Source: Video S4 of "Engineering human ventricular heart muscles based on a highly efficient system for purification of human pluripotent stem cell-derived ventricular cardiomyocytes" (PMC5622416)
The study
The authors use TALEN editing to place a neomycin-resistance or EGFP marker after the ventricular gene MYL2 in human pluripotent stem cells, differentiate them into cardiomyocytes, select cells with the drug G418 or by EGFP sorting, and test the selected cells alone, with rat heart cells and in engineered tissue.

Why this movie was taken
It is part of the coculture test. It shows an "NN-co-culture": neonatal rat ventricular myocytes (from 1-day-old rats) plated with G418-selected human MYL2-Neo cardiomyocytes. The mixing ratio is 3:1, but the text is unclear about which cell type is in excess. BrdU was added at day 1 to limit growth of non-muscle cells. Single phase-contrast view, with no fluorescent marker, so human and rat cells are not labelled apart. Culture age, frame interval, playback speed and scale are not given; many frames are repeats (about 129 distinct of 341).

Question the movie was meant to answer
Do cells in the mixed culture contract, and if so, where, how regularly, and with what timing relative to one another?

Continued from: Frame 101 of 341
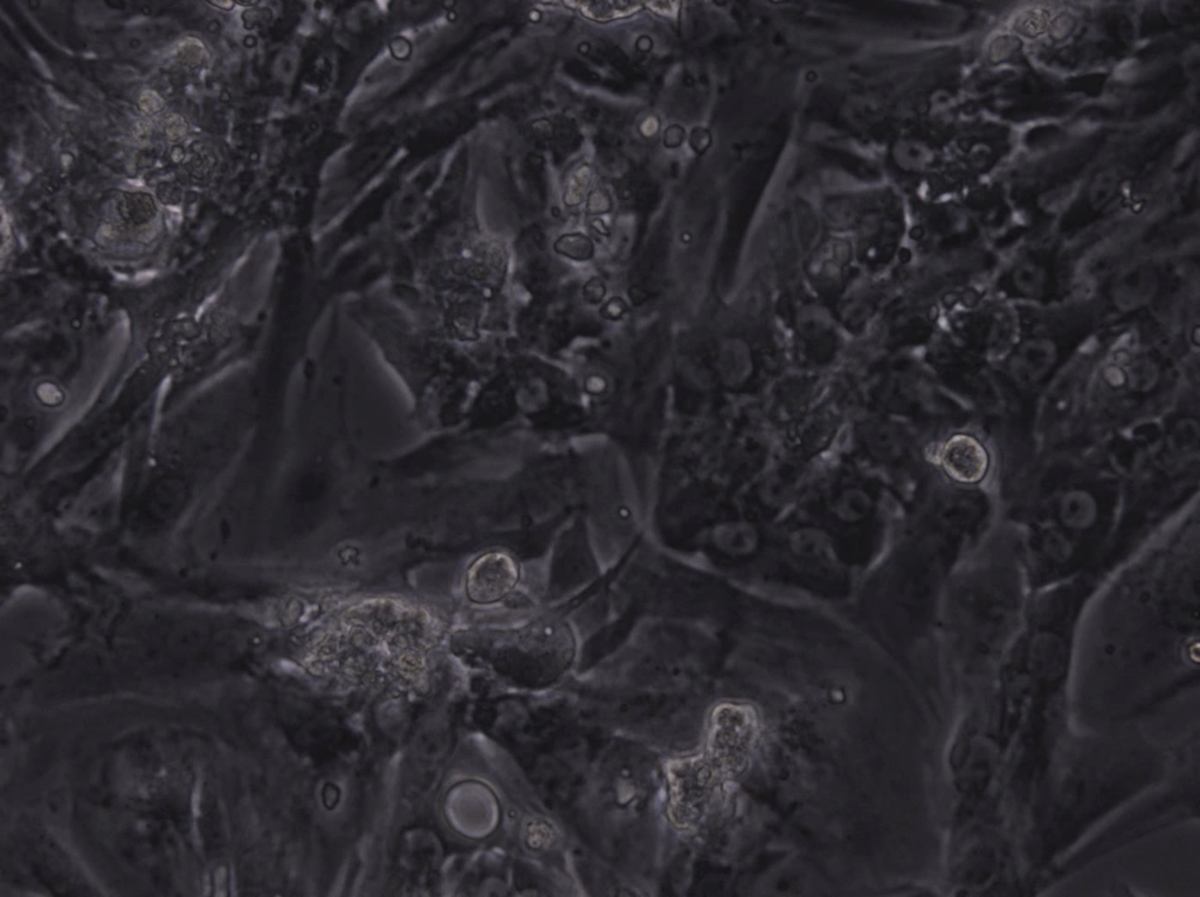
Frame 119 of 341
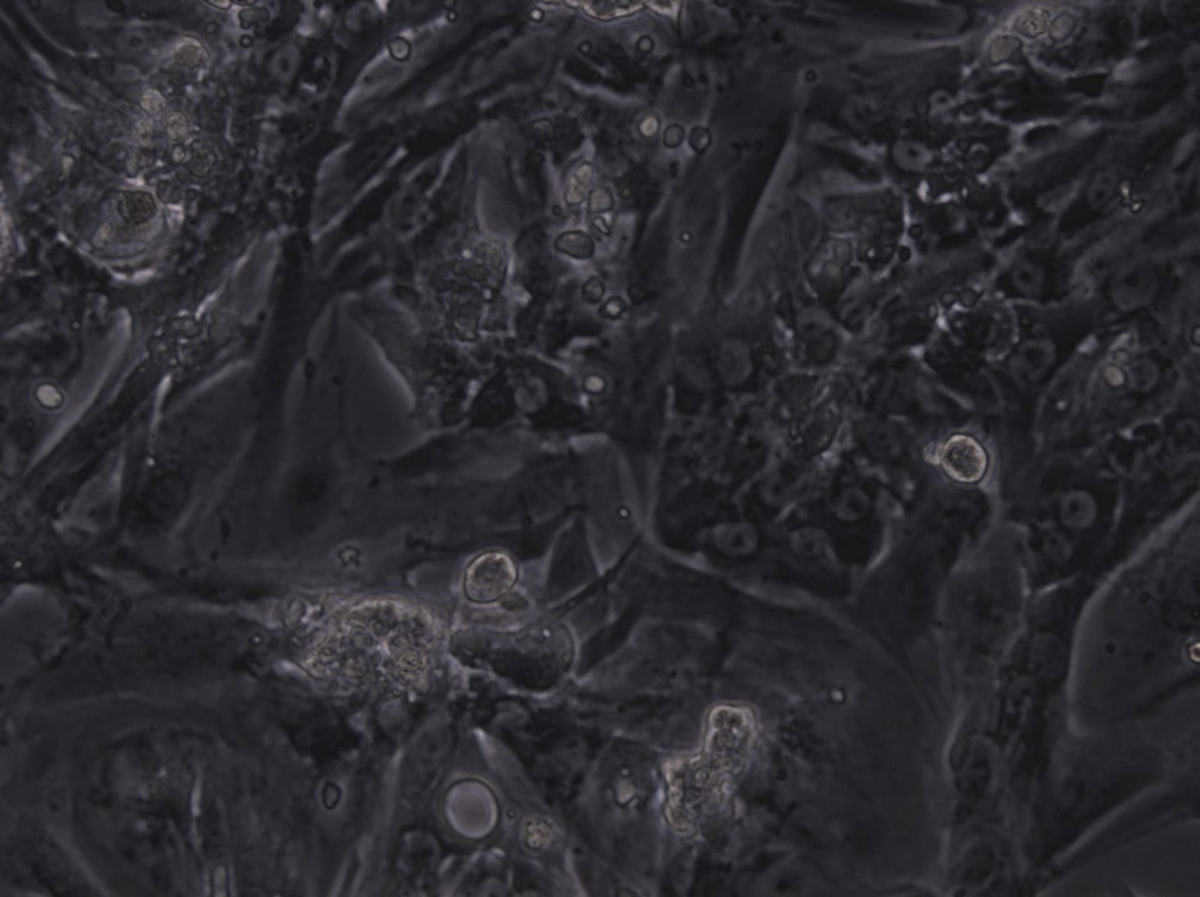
The coculture makes its third contraction, so its beating is now plainly rhythmic. After rest, early shortening appears from frame 108, and by frame 119 the layer is at full shortening, 47 frames after the previous peak. Cells on both sides of the granular mass around the upper rounded cell are drawn in toward it. The clump's upper lobe moves toward the large dark cell, and that cell, its rounded neighbour and the strand shift the other way relative to the pointed cell below.

Peak intervals of 48 and then 47 frames are as regular as the image updates allow. A single pacemaking source passing action potentials between patches would explain one shared interval, since independent pacemakers should drift apart.

As before, the granular, nucleated area and the smooth round body contribute little at the first step and catch up at the second. The refractile cell by the granular area shifts slightly toward it, while the paired nuclei barely move, so force falls off over a cell or two. Rhythm is shown, and coupling across some of the layer is likely; the species of the coupled cells is not shown.

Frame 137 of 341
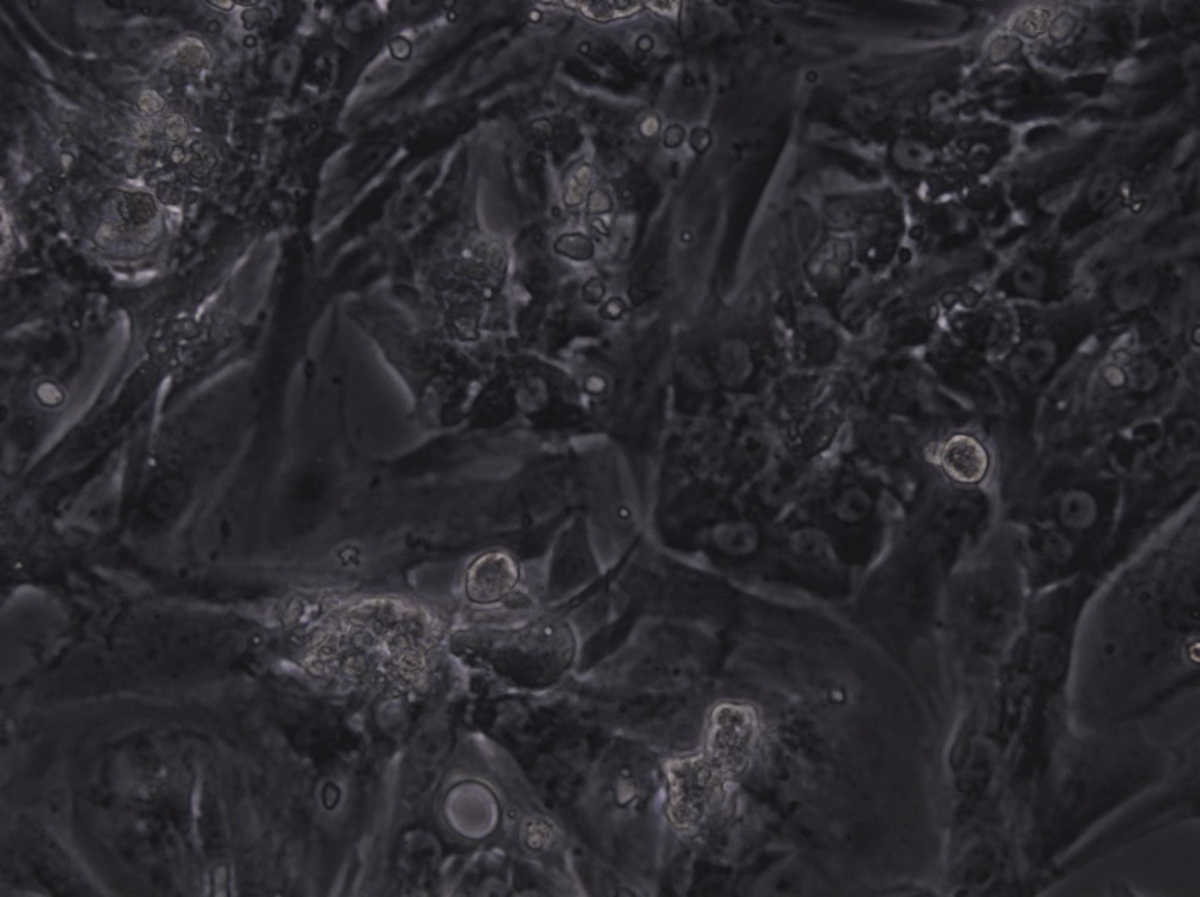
The coculture relaxes from its third beat along the same path as before. The cells hold peak shortening until frame 126. By frame 127 the granular mass around the upper rounded cell has let its flanks out almost completely and the two-lobed clump is about two thirds recovered. By frame 137 both are at rest, with only the granular, nucleated area, the patch above the centre and the smooth round body still slightly drawn in.

Recovery follows calcium uptake by the sarcoplasmic reticulum, as cross-bridges detach and elastic neighbours pull the cells out again. The early group around the clump and the large dark cell behaves as one mechanical unit, since its parts leave and return in step.

The late group is spread over several separate places with quieter cells between, so a single slow pull from one site would not easily account for it. Delayed conduction through less well coupled cells, or myocytes with slower kinetics, fits better. Human stem-cell-derived and neonatal rat myocytes might differ in this way, but nothing here identifies either.

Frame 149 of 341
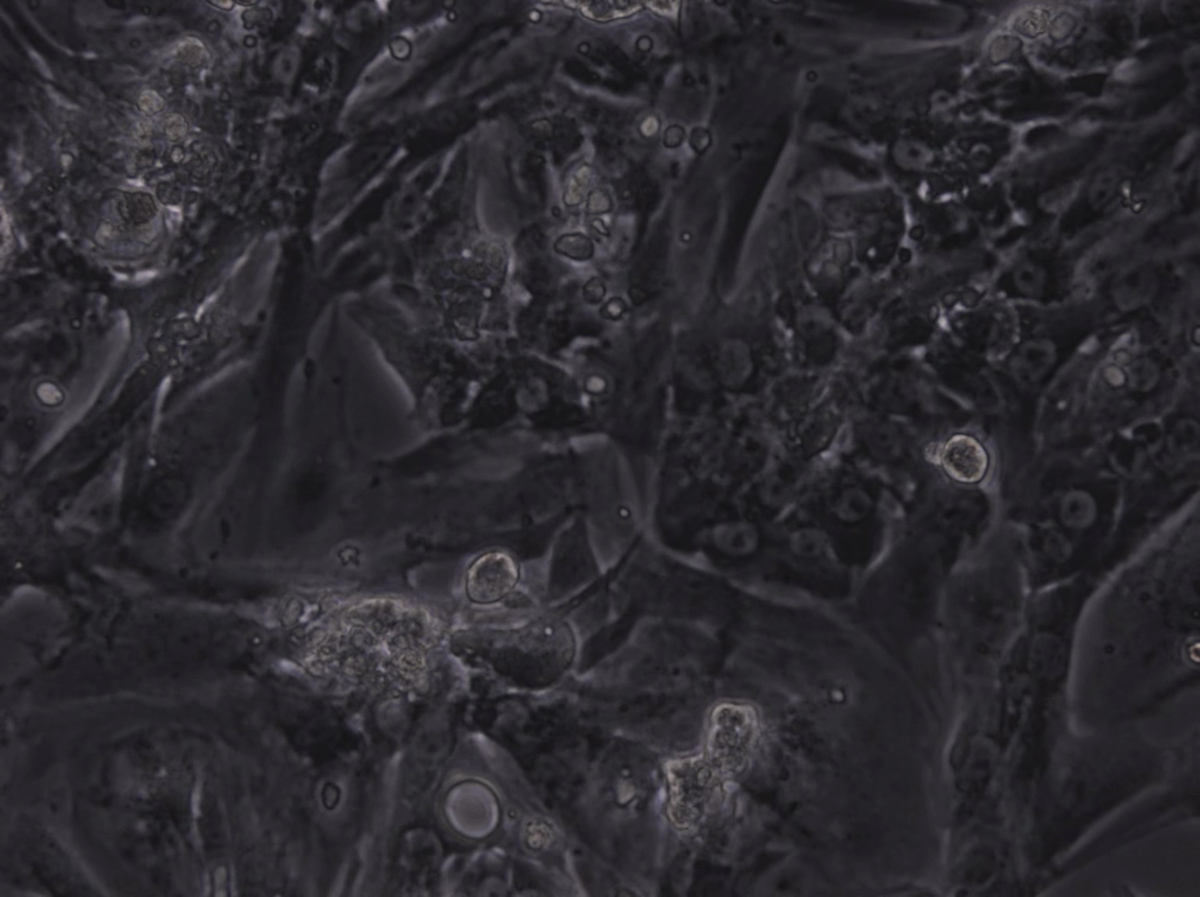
The coculture is between beats. The two-lobed clump, the rounded cell beside the large dark cell and the strand-like cell stay at rest throughout. The granular, nucleated area and the smooth round body release their last remaining displacement at about frame 147, and from then nothing moves.

This position is the resting state, the same one the cells returned to after each earlier stroke. With cytosolic calcium low, myosin is largely disengaged, and the elastic pull of neighbours and adhesions sets cell length.

The late patches' slow tail fills much of the interval, so a completely quiet layer lasts for only about one image update before the next stroke would be due at this rhythm. The small body at the lower edge of the rounded cell remains visible throughout, so it belongs to the resting arrangement and does not mark contraction. A pause like this cannot separate electrical coupling from mechanical pull.

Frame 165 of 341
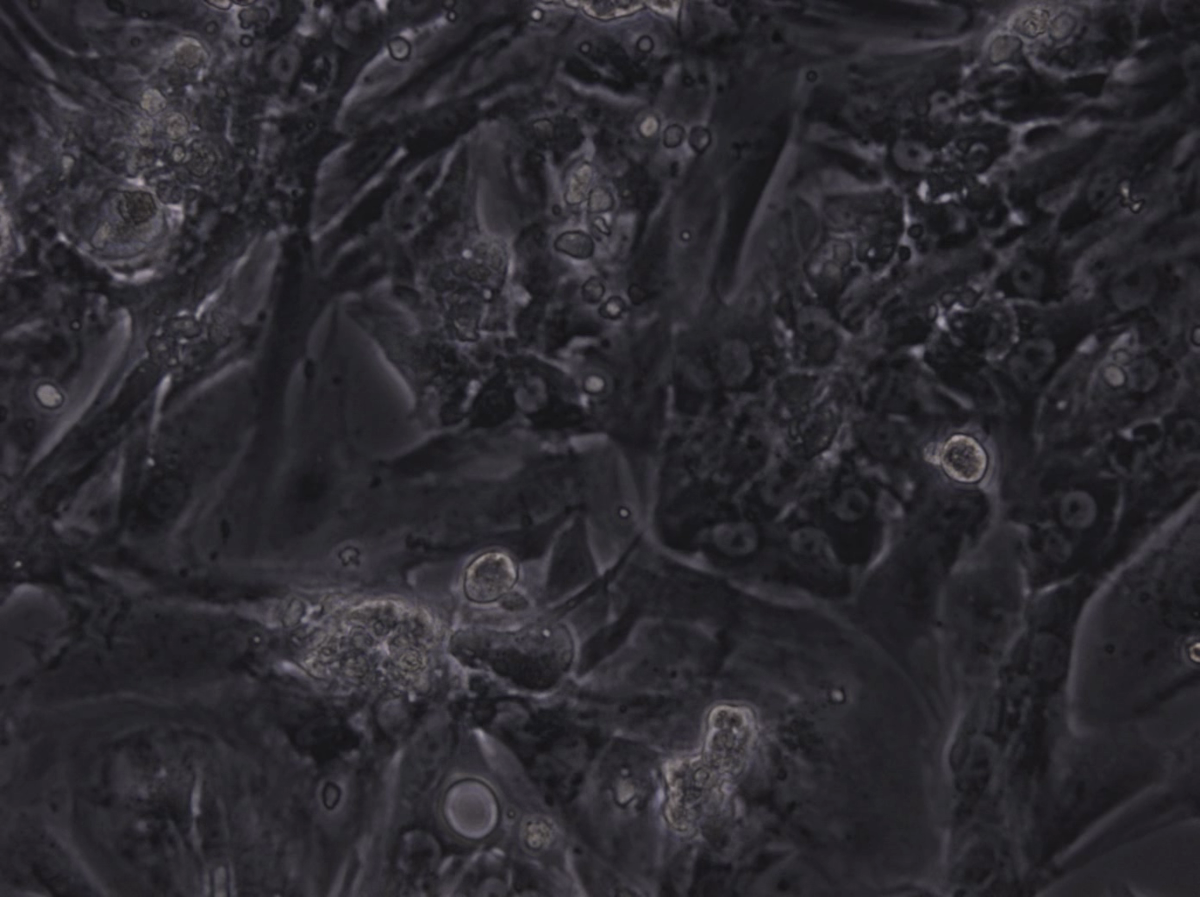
The coculture contracts for the fourth time. From frame 156 the early patches begin to draw in, and at frame 165 shortening is at its height, 46 frames after the previous peak. Around the granular mass of the upper rounded cell, both flanks converge. The two-lobed clump and the pointed cell again move toward each other, and the large dark cell and its rounded neighbour are carried toward the granular mound beside them.

Separate centres of shortening therefore fire together: each patch pulls toward its own middle, with no common sideways slide that would betray drift or moving medium. Action potentials passed through gap junctions are the likeliest link over these distances, because the broad cells between patches scarcely deform, and force alone would have to cross them.

In other cultures, cardiac fibroblasts can connect separate myocyte groups electrically, with added delay (PMC3123623). That would fit quiet, probably non-muscle cells between beating patches here, but it is a guess. No marker shows which patches are rat, human or mixed.

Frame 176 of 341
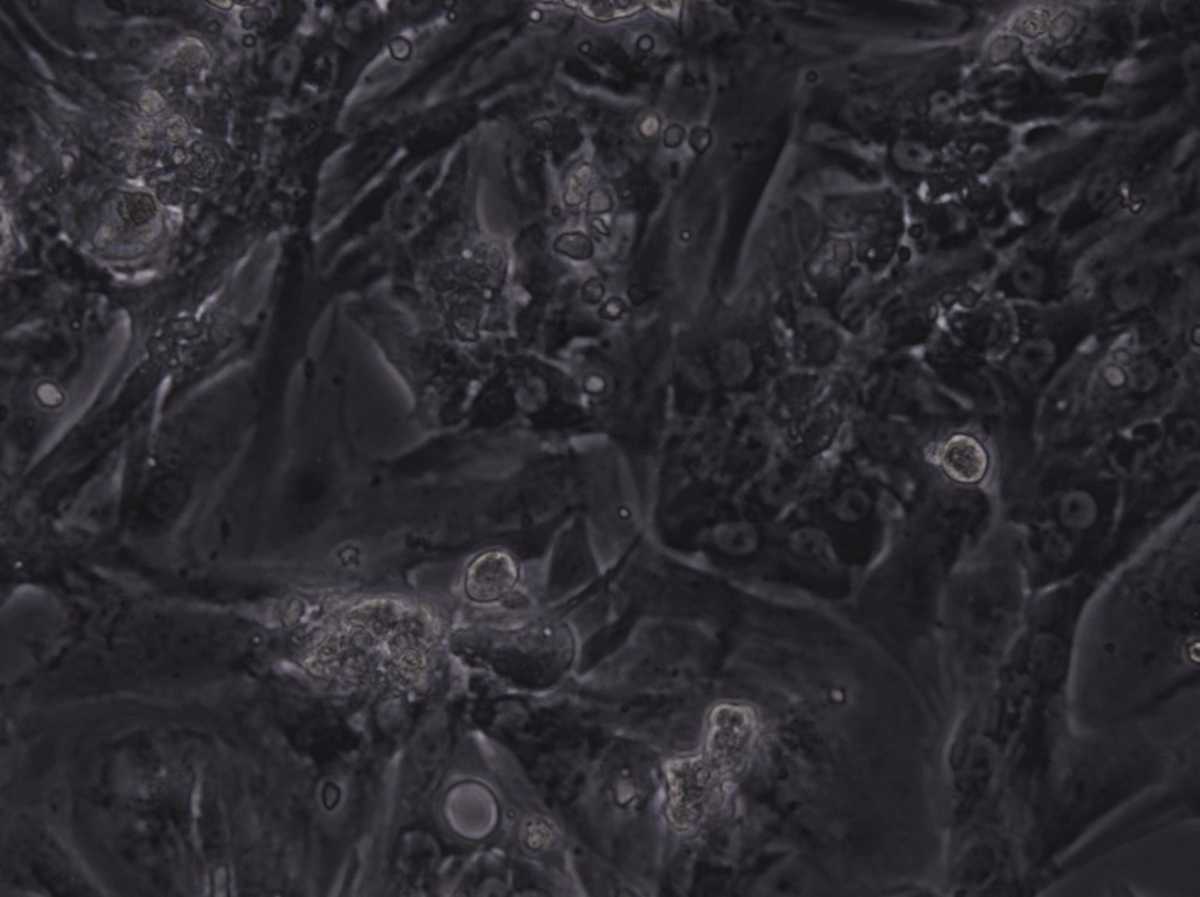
The coculture is in early relaxation from its fourth beat. At frame 174 the flanks of the granular mass around the upper rounded cell have sprung back nearly to rest, the pointed cell's tip has almost followed, and the clump's upper lobe has recovered about two thirds of its stroke. The rounded cell beside the large dark cell has come only part of the way.

The granular, nucleated area and the smooth round body remain at their furthest positions, as they have at this stage of every beat. So while the early myocytes are removing calcium, the late ones still generate or bear nearly full tension.

The direction of recovery is the reverse of the stroke at each place, as elastic recoil requires. Loose material settling in the medium would not retrace a different path in each patch. The beat is therefore shared but spread in time, with late cells lagging by a modest fraction of the cycle; one image update is too coarse to say whether this is conduction delay or slower contraction.

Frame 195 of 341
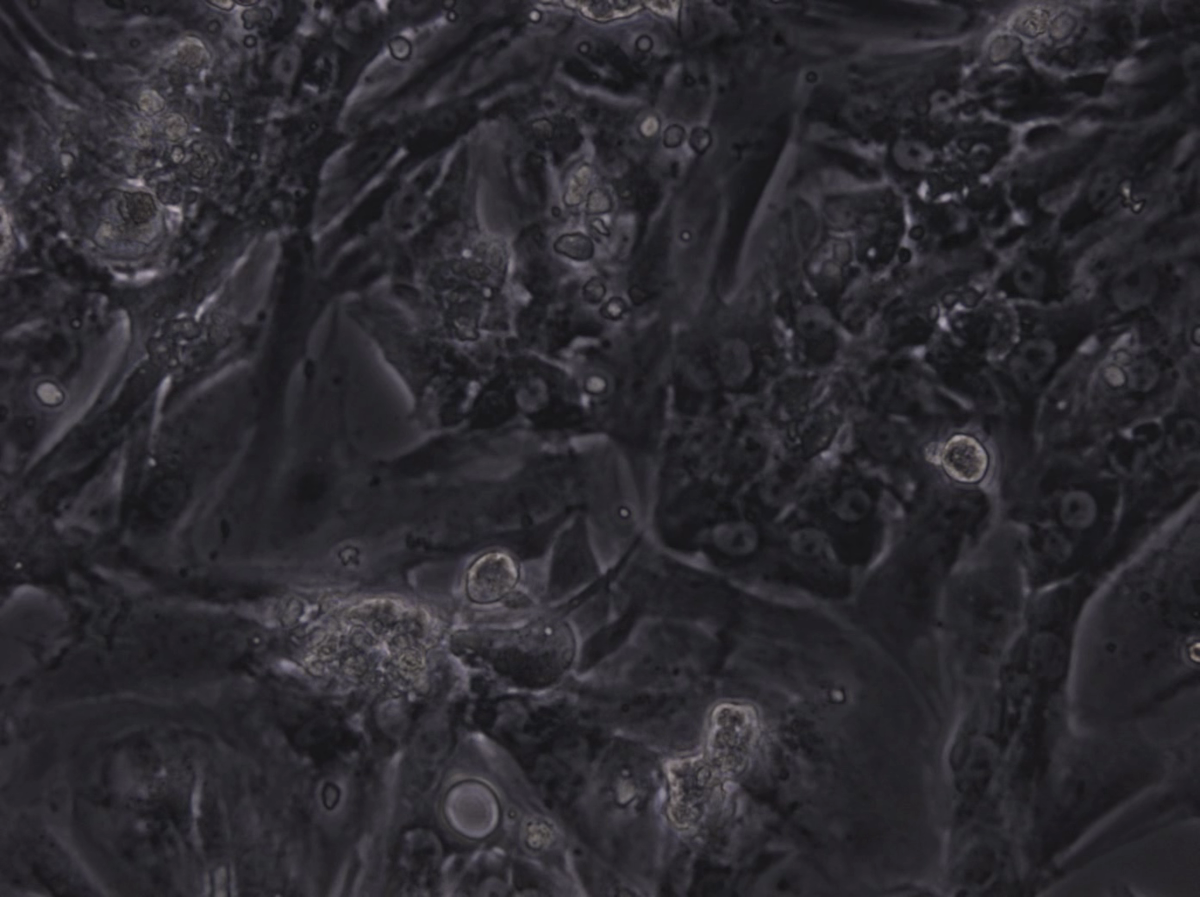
The coculture finishes its fourth relaxation and rests. By frame 185 the two-lobed clump, the rounded cell beside the large dark cell and the granular mass around the upper rounded cell are back in place, and by frame 193 the slower granular, nucleated area and smooth round body have joined them. Nothing is displaced at the end.

The resting positions have stayed almost the same from beat to beat, so force is carried elastically and the cells are not being torn loose, creeping or migrating over this clip. Firm adhesions and well-seated sarcomeres would do this. The rounded cell beside the large dark cell may have shifted very slightly between rests, which a loosely attached body could do.

The pause again belongs to the rhythm. Diastolic calcium is presumably low in all patches at once for only a short part of each cycle, because the late group is still letting go after the early group has rested.

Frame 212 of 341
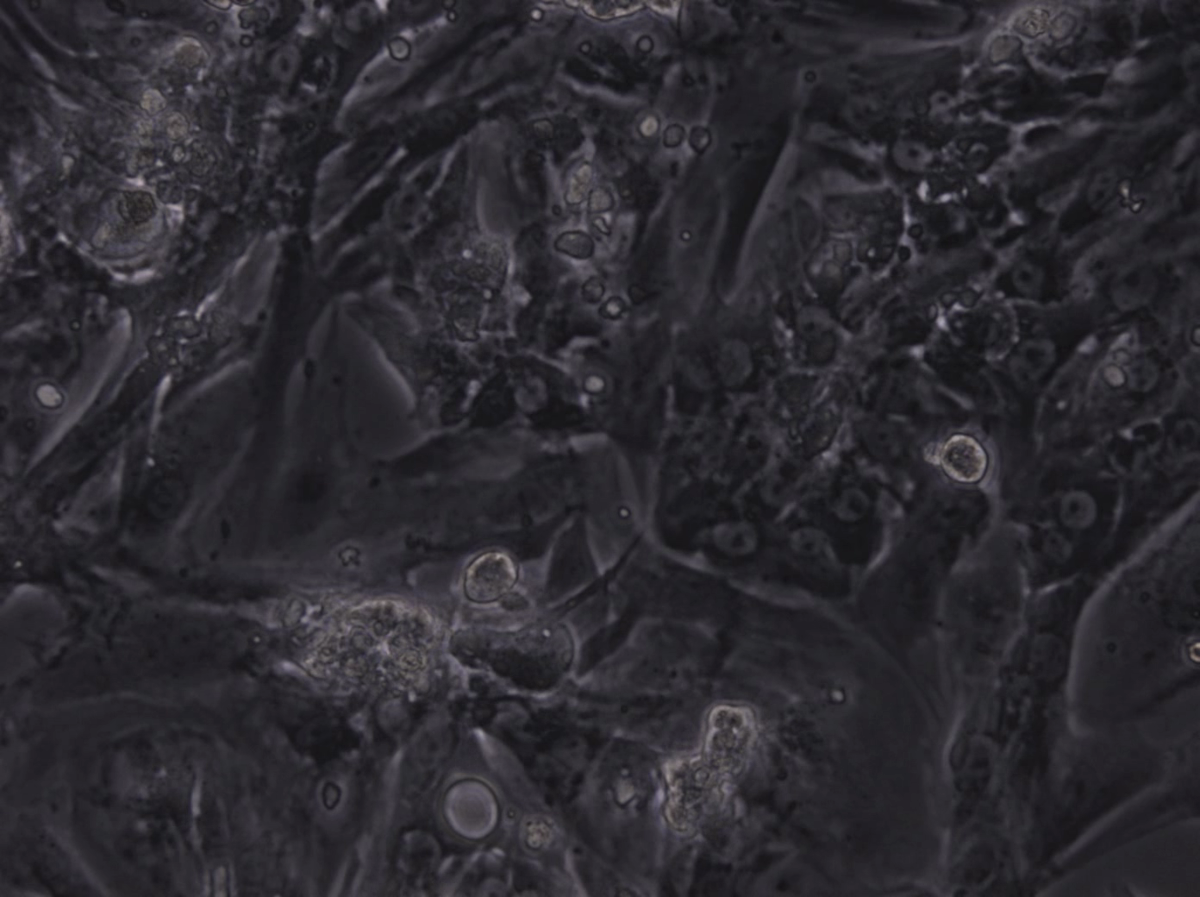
The coculture contracts for the fifth time, and its rhythm has not changed. Early shortening shows from frame 203 and the peak from frame 212, 47 frames after the last. The clump's upper lobe travels toward the large dark cell by about 5% of the width of the smooth round body, as in each earlier beat, and the cells flanking the granular mass of the upper rounded cell converge on it.

Equal strokes at equal intervals suggest that each action potential releases a similar amount of calcium and that the sarcoplasmic reticulum has time to refill between beats. There is no alternation of strong and weak beats and no missed beat.

The granular, nucleated area is displaced at the peak too, although it started later. The dark strands beside the broad cells remain still. Their stillness marks them as mechanically silent ground between active patches, and argues against a focus or stage shift. Patches this steady in their relation are probably electrically linked, but rat-human coupling is not tested by motion alone.

